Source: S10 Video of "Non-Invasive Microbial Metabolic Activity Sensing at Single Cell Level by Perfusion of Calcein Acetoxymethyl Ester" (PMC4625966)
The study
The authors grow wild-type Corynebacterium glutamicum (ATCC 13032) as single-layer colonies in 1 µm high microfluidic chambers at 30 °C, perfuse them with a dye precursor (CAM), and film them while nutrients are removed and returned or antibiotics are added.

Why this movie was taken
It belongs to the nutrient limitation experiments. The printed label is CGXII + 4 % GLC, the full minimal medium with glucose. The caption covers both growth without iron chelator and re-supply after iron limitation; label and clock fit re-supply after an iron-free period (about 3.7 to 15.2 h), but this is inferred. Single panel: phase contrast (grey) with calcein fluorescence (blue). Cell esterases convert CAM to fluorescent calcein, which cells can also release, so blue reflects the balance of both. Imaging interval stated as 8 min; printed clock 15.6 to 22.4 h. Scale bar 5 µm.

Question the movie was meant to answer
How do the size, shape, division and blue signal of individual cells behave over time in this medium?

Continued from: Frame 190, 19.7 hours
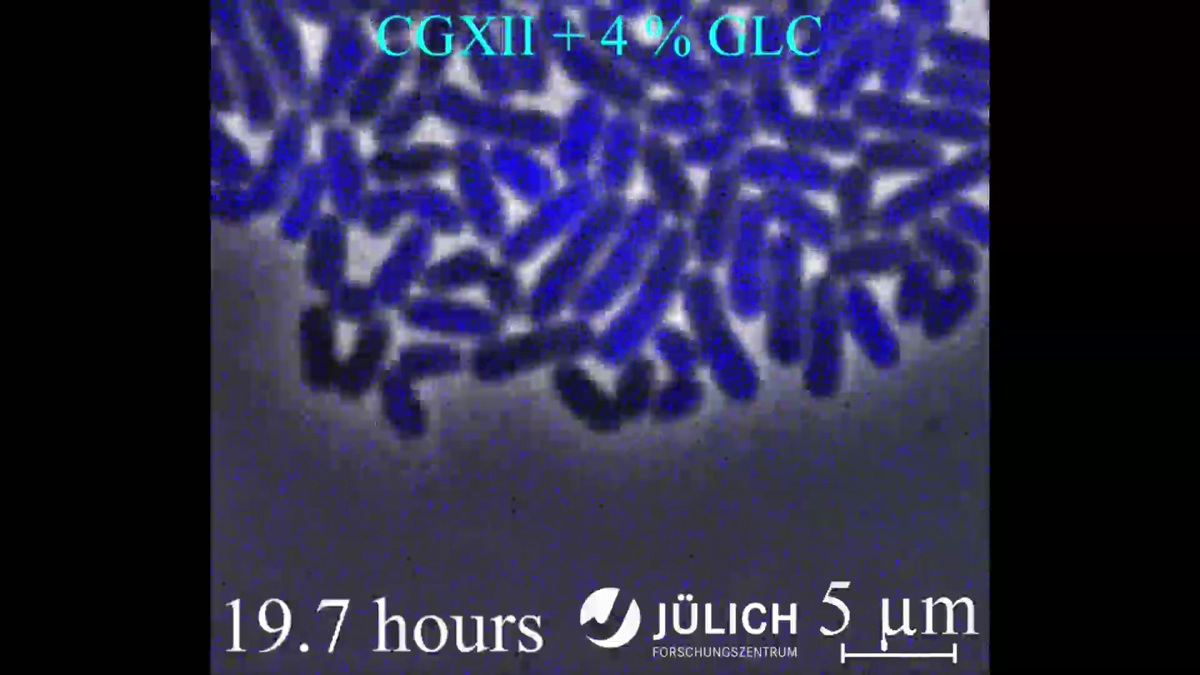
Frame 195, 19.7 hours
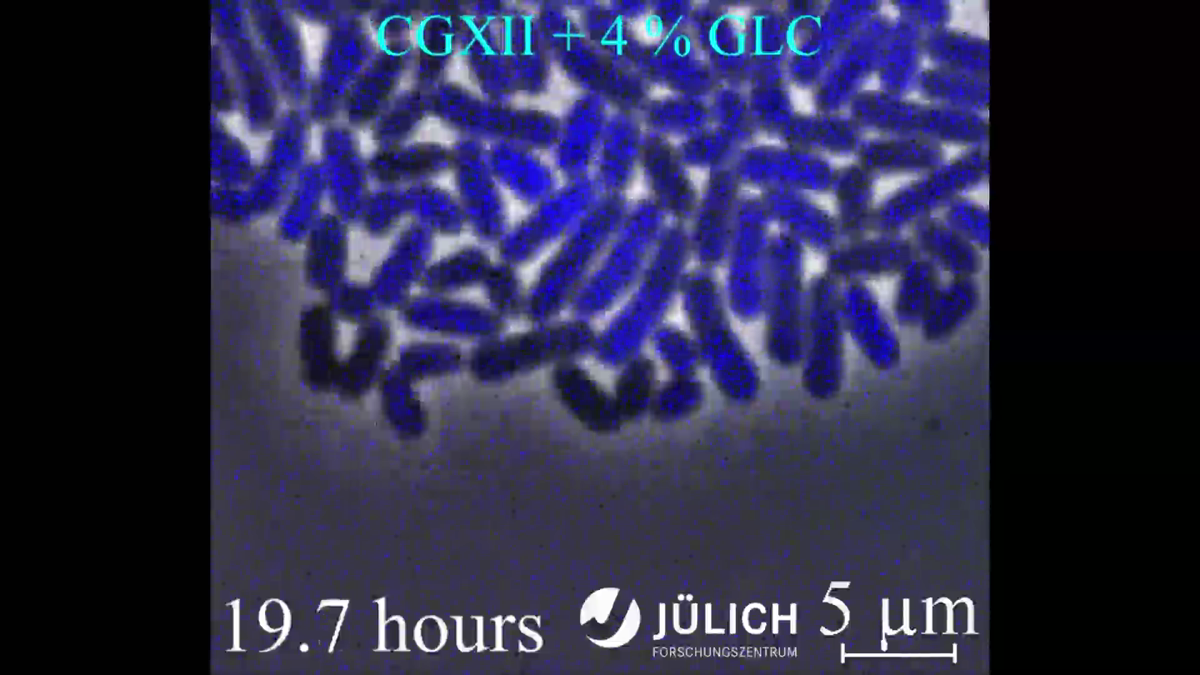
The colony shows no biological change here: no rod bends, lengthens or shifts, the newly hinged daughters keep their angles, and calcein differs between neighbours just as before. The clock still reads 19.7 h and these are probably repeats of one exposure, so the stillness does not mean that growth or division has paused.

For the same reason, the unchanged calcein in the new edge daughters cannot yet show whether they retain dye after separating, and the steady brightness of the interior rods adds nothing on how cells lose it. Only the next true exposure can show whether septa keep tearing at the pace set by growth.

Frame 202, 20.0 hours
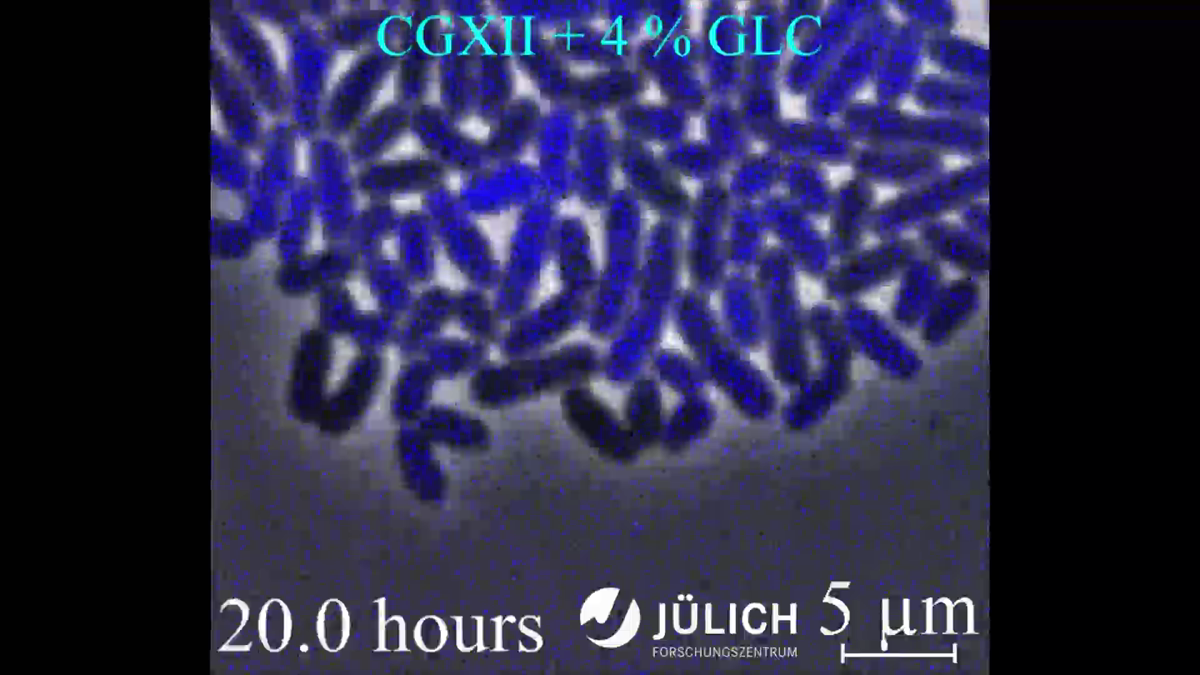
The colony keeps dividing, with several snaps between 19.8 and 20.0 h. The rod just inside the hinged edge pair bends by 19.8 h and is sharply angled by 20.0 h, a central-edge rod of about 5 µm folds into a V, and a long interior rod snaps apart. The unequal interior break seen earlier is now clearly two angled cells. These events, spread over two exposures, are no more than expected if about 90–100 cells double in roughly 2 h, so they are not evidence of synchrony after nutrient return.

The edge pair closes from an open bend to a V and moves roughly 3 µm outward. The rod snapping behind it probably supplies much of that push, with little resistance from open medium.

Calcein in the long interior rod was already fading by 19.8 h, before it snapped, so loss there cannot be caused by daughter separation. Nearby, a short rod lengthens modestly yet stays among the brightest, again favouring cell-specific export or reduced conversion over bleaching.

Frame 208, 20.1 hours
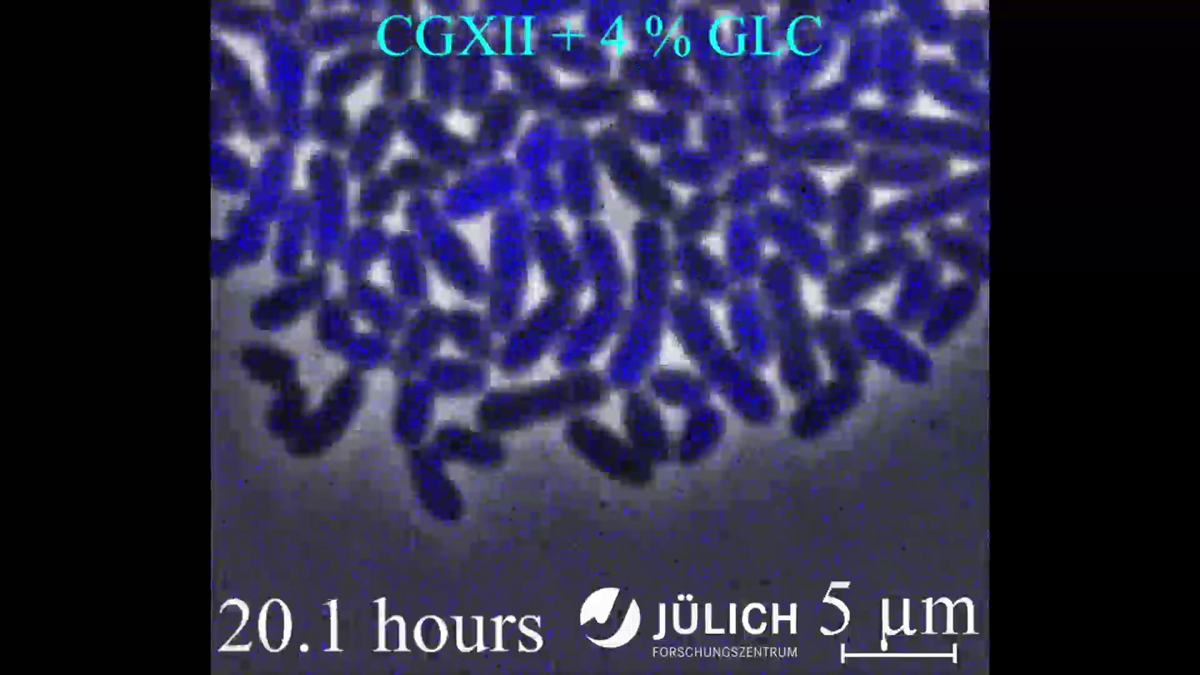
The colony keeps dividing, with interior and edge cells snapping in the same imaging step. The outer cell of the dark flank pair, about 4 µm long, breaks into two short hinged daughters, making a zigzag with its undivided partner. A dim interior rod of about 3.5 µm folds into two angled cells, and a longer rod behind the central edge bends sharply, probably splitting too. Those dim cells divide at only 3.5–4 µm, while others reached nearly 7 µm, so length alone does not set division time here.

The outermost hinged pair moves about 1 µm farther out, probably pushed by growth and snapping behind it.

The brightest short interior rod now loses some calcein without clearly dividing, so the cells that held dye longest are also beginning to shift. The newly split flank daughters stay as dark as their mother, so low calcein does not by itself mean arrest. The very dark, straight rod at the central edge behaves differently: it has hardly lengthened since 19.1 h, staying near 5.5 µm without dividing while its neighbours grow and snap. Dark cells therefore include both active and nearly stalled ones.

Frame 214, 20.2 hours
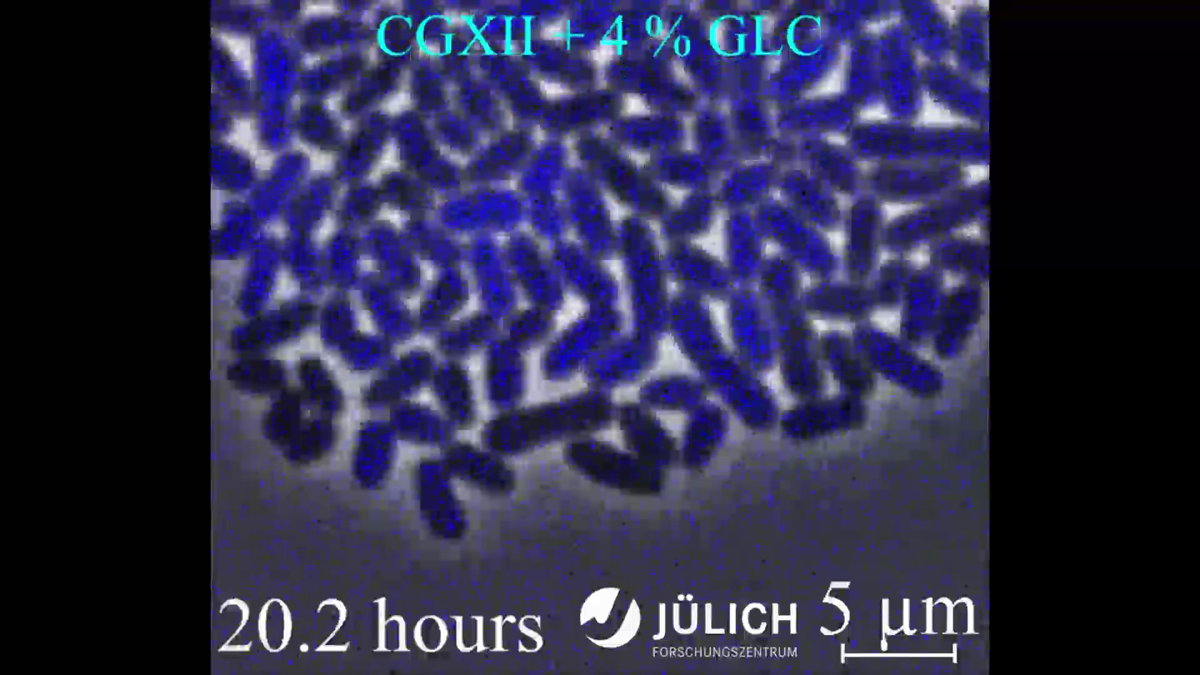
The colony keeps dividing, and the snapping now relieves crowding just behind the central edge. A long, curved rod there breaks into two daughters meeting at a clear angle, its long neighbour bends sharply near its outer end, and an edge-side rod on the opposite flank appears to split as well. The curved rod may have been buckling under pressure from growing neighbours before its septum tore, though the bend could also have been the start of the snap. In the dark flank trio, the long partner folds inward and probably divides, turning the zigzag into a compact cluster.

As the interior cells rotate, they close triangular gaps between them and probably drive one edge cell more than 2 µm outward, apparently separating it from its neighbour; the outermost V moves less than 1 µm.

The brightest interior rod dims only slightly, about as much as bright cells across the colony, so this step does not single out any cell's export or conversion.

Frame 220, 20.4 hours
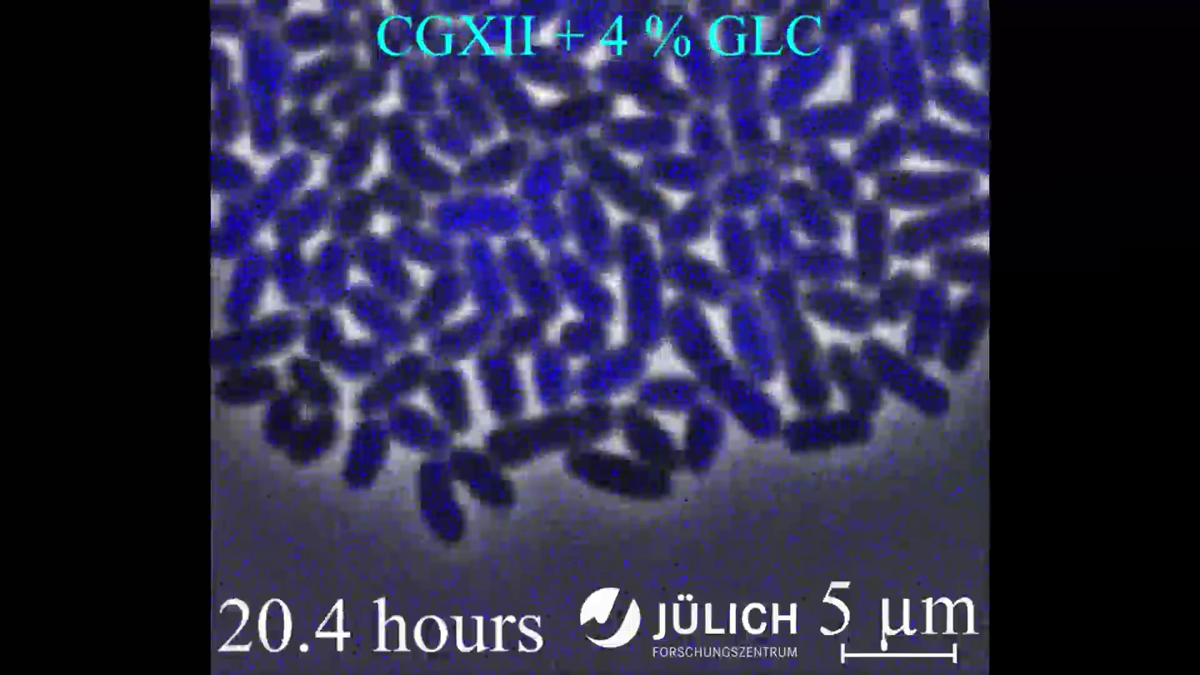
The colony keeps growing and dividing at a pace that still fits its growth. Toward the opposite flank, a straight interior rod of about 5.5 µm snaps into two angled daughters of roughly 3 µm each. Behind the central edge, the lower arm of the sharply bent rod appears to split into two short cells. If both arms came from that one rod, its two septa were probably close to ready together, as happens when growth outpaces separation. A nearby edge rod of nearly 7 µm narrows and kinks near its middle, perhaps dividing next.

Growth and rotation close small interior gaps and open others, and probably drive the dark flank rod about 1 µm outward, while the outermost V hardly moves.

Calcein falls most clearly in the bent rod's cells, more than dilution over so short a step would allow. Many others dim slightly, which may be partly optical. The brightest short interior rod remains brightest and undivided, so cells still differ in conversion or export.

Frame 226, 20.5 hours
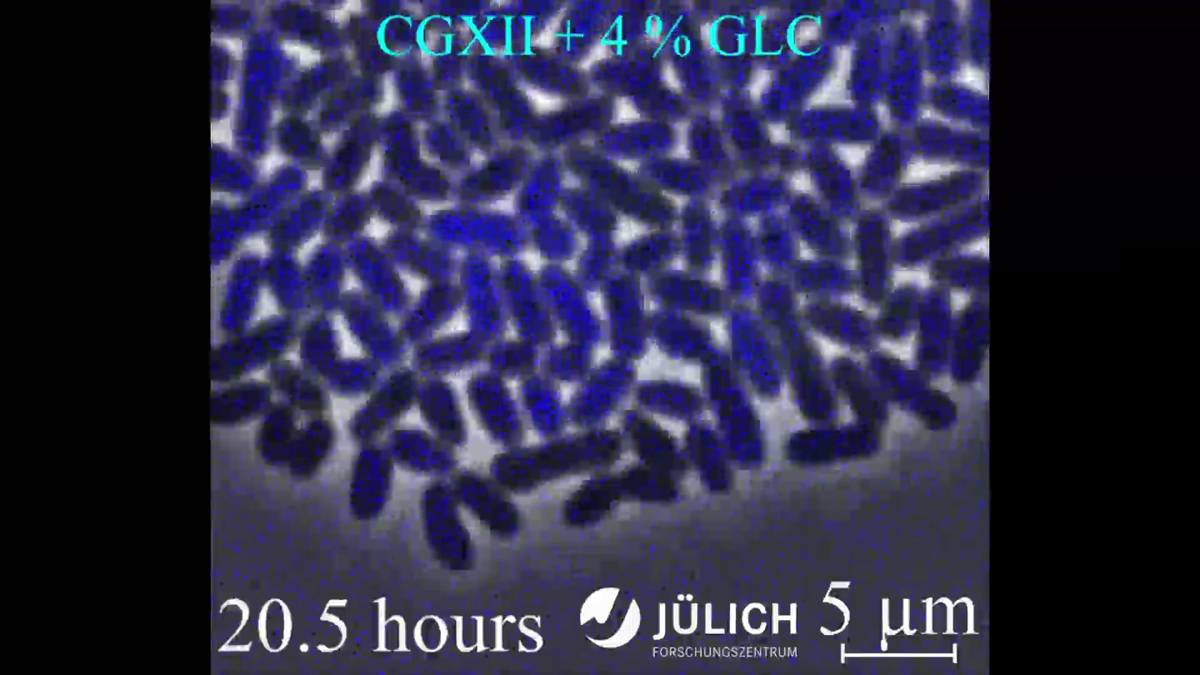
The colony keeps growing and dividing, and its margin is pushed outward again. The long edge rod that had begun to kink completes its division: it snaps near the narrowed middle into two sharply angled daughters, opening a wider gap behind them. A dark rod at the outermost central edge, about 4.5 µm long, also appears to break into two bent daughters. Behind the margin, a straight rod of about 5.5 µm gives way to a body of about 3.5 µm, probably one daughter, its sister having rotated among neighbours. These rearrangements and wall growth probably drive the outermost V about 1 µm outward and spread the row behind it.

Very dark and moderately labelled cells divide alike, again separating calcein level from division. The bent rod's cells look brighter than before, so their earlier fall was probably partly optical or reversible rather than sustained export. The brightest interior rod remains undivided and brightest, supporting persistent differences in conversion or export.

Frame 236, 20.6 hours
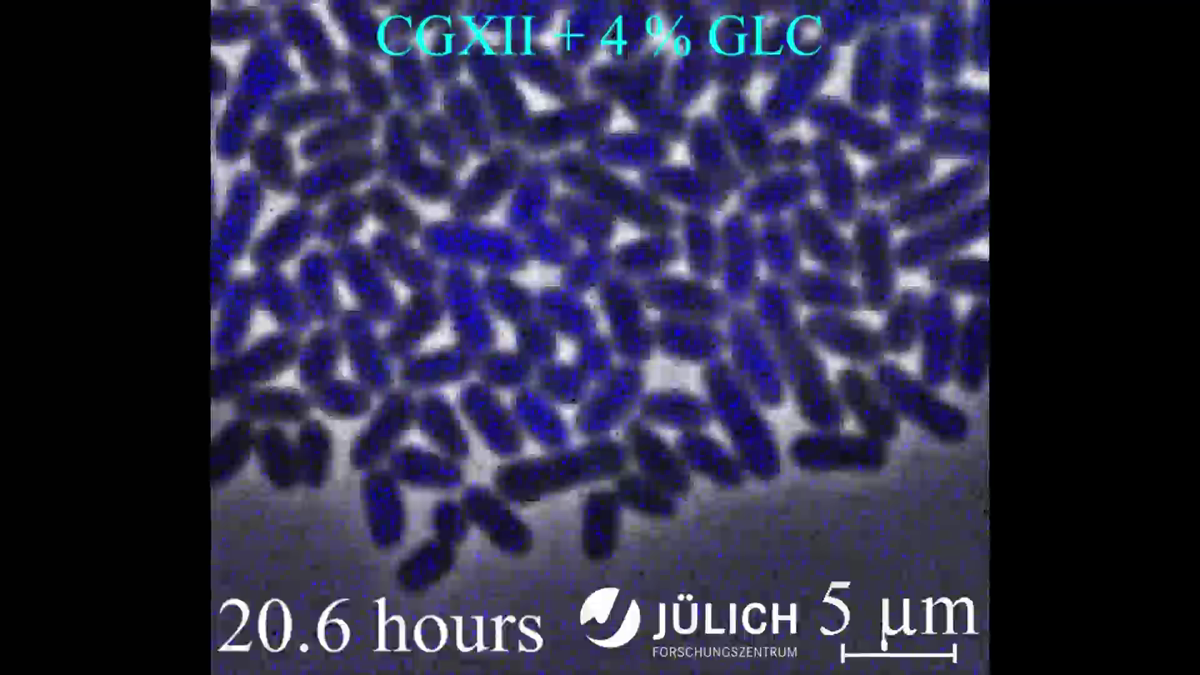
The colony keeps dividing, and a cell born at the edge during the movie now divides again. One arm of the outermost V, about 4 µm long, breaks within one imaging step into two sharply angled daughters, apparently of unequal length, while its sister stays whole. This V can be followed back to the pair that snapped at 19.7 h, so this arm's cycle took only about 0.9 h. Its mother was about 5 µm long at division, and the arm itself grew by only about a quarter to a third before splitting. Dividing before doubling fits recovering cells clearing a backlog of delayed separations and returning to shorter lengths, so this snap need not mean fast growth.

The dark central-edge daughters fold further, the outer one swinging into open medium, and the dark flank cluster opens from a U into nearly parallel cells, probably shoved from behind. Inside, the bright curved group rearranges into a ring around a new gap, probably with another division.

That group dims again, so its fluctuations may be partly optical. The brightest rod stays undivided at about 4 µm, and the V's daughters match their dark mother.

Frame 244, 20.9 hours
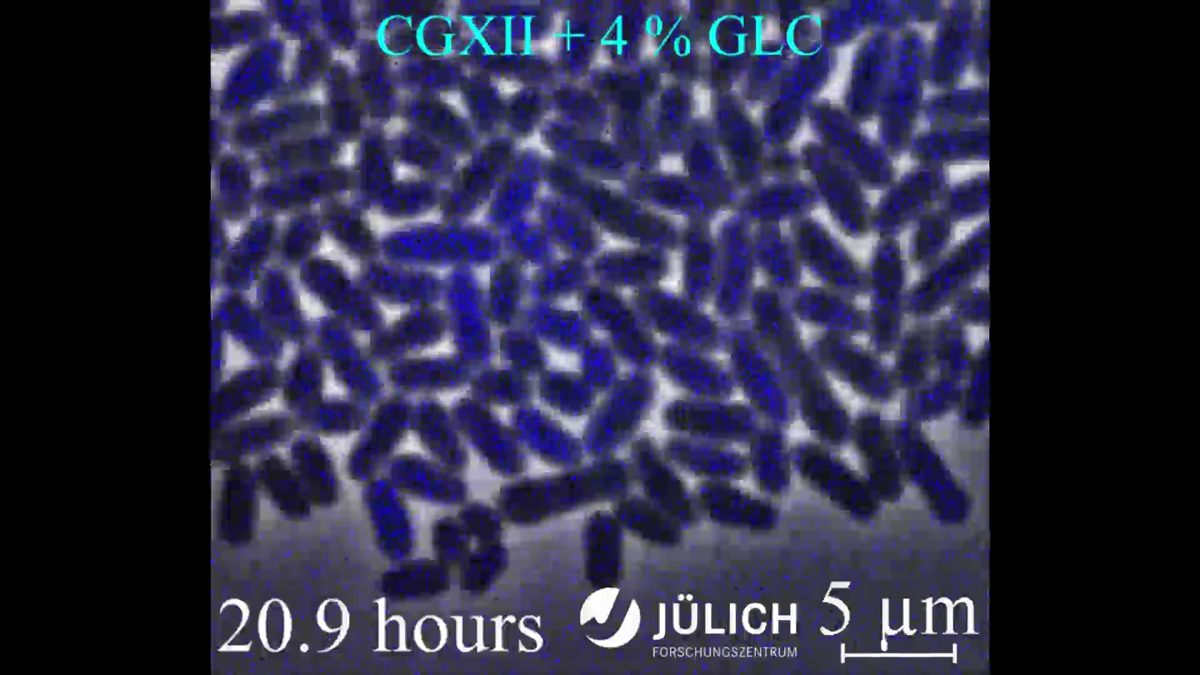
The colony keeps growing and dividing, and sister cells born at the edge now finish their cycles at different times. The undivided arm of the outermost V snaps between 20.8 and 20.9 h, about a quarter-hour after its sister, leaving four short cells in a compact cluster. Since this V arose at 19.7 h, the second arm's cycle took about 1.2 h. Behind the edge, a rod of nearly 6 µm appears to bend into two sharply angled daughters.

The brightest interior rod has lengthened from about 3.2 µm at 20.1 h to nearly 5 µm without dividing. This implies doubling in roughly one and a half hours, close to the colony's pace of about 1.7 h in the wider recording, so the earlier 3 h estimate no longer holds.

Growth and snapping probably push the flank and central-edge cells 1–2 µm outward. Many interior cells dim modestly, perhaps partly optically. The elongating rod stays among the brightest but loses a clear share of its signal between 20.5 and 20.9 h, more than its growth over that time would dilute. Conversion therefore no longer matches its losses, even though it grows at a normal pace.

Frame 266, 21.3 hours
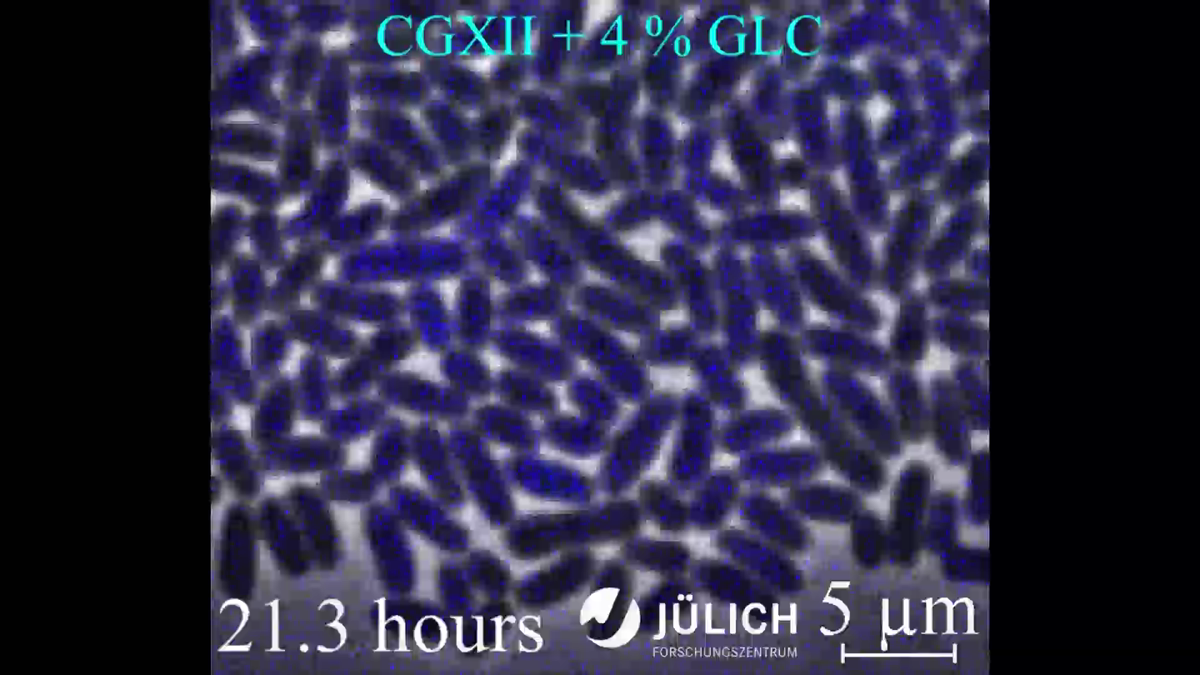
The colony grows and divides throughout this interval, with cells snapping in succession. By 21.0 h a moderately labelled rod behind the edge breaks into two daughters, which then drift apart. By 21.2 h the dark rod beside it, about 4 µm long, and another interior rod toward the opposite flank do the same. By 21.3 h two edge rods on that flank appear to split as well, one into an L-shaped pair. Steady snapping is what a colony doubling in about 1.7 h should show, without any need for synchrony.

Not every cell keeps up. The long, very dark rod at the central edge still has not divided, and measures about 5.9 µm, only about a tenth longer than at 19.1 h, while the colony has more than doubled. It may be a cell that failed to recover from iron starvation.

Growth and snapping probably push much of the margin another 1–2 µm outward, carrying the compact four-cell cluster with it.

The brightest rod reaches about 5.5 µm, still undivided, and dims somewhat. A nearby bright rod gives way to a shorter bright body, probably one daughter, which then fades. The remaining bright cells thus become more like their neighbours, as expected if export, reduced conversion and dilution now outpace calcein production, though changing focus may contribute.

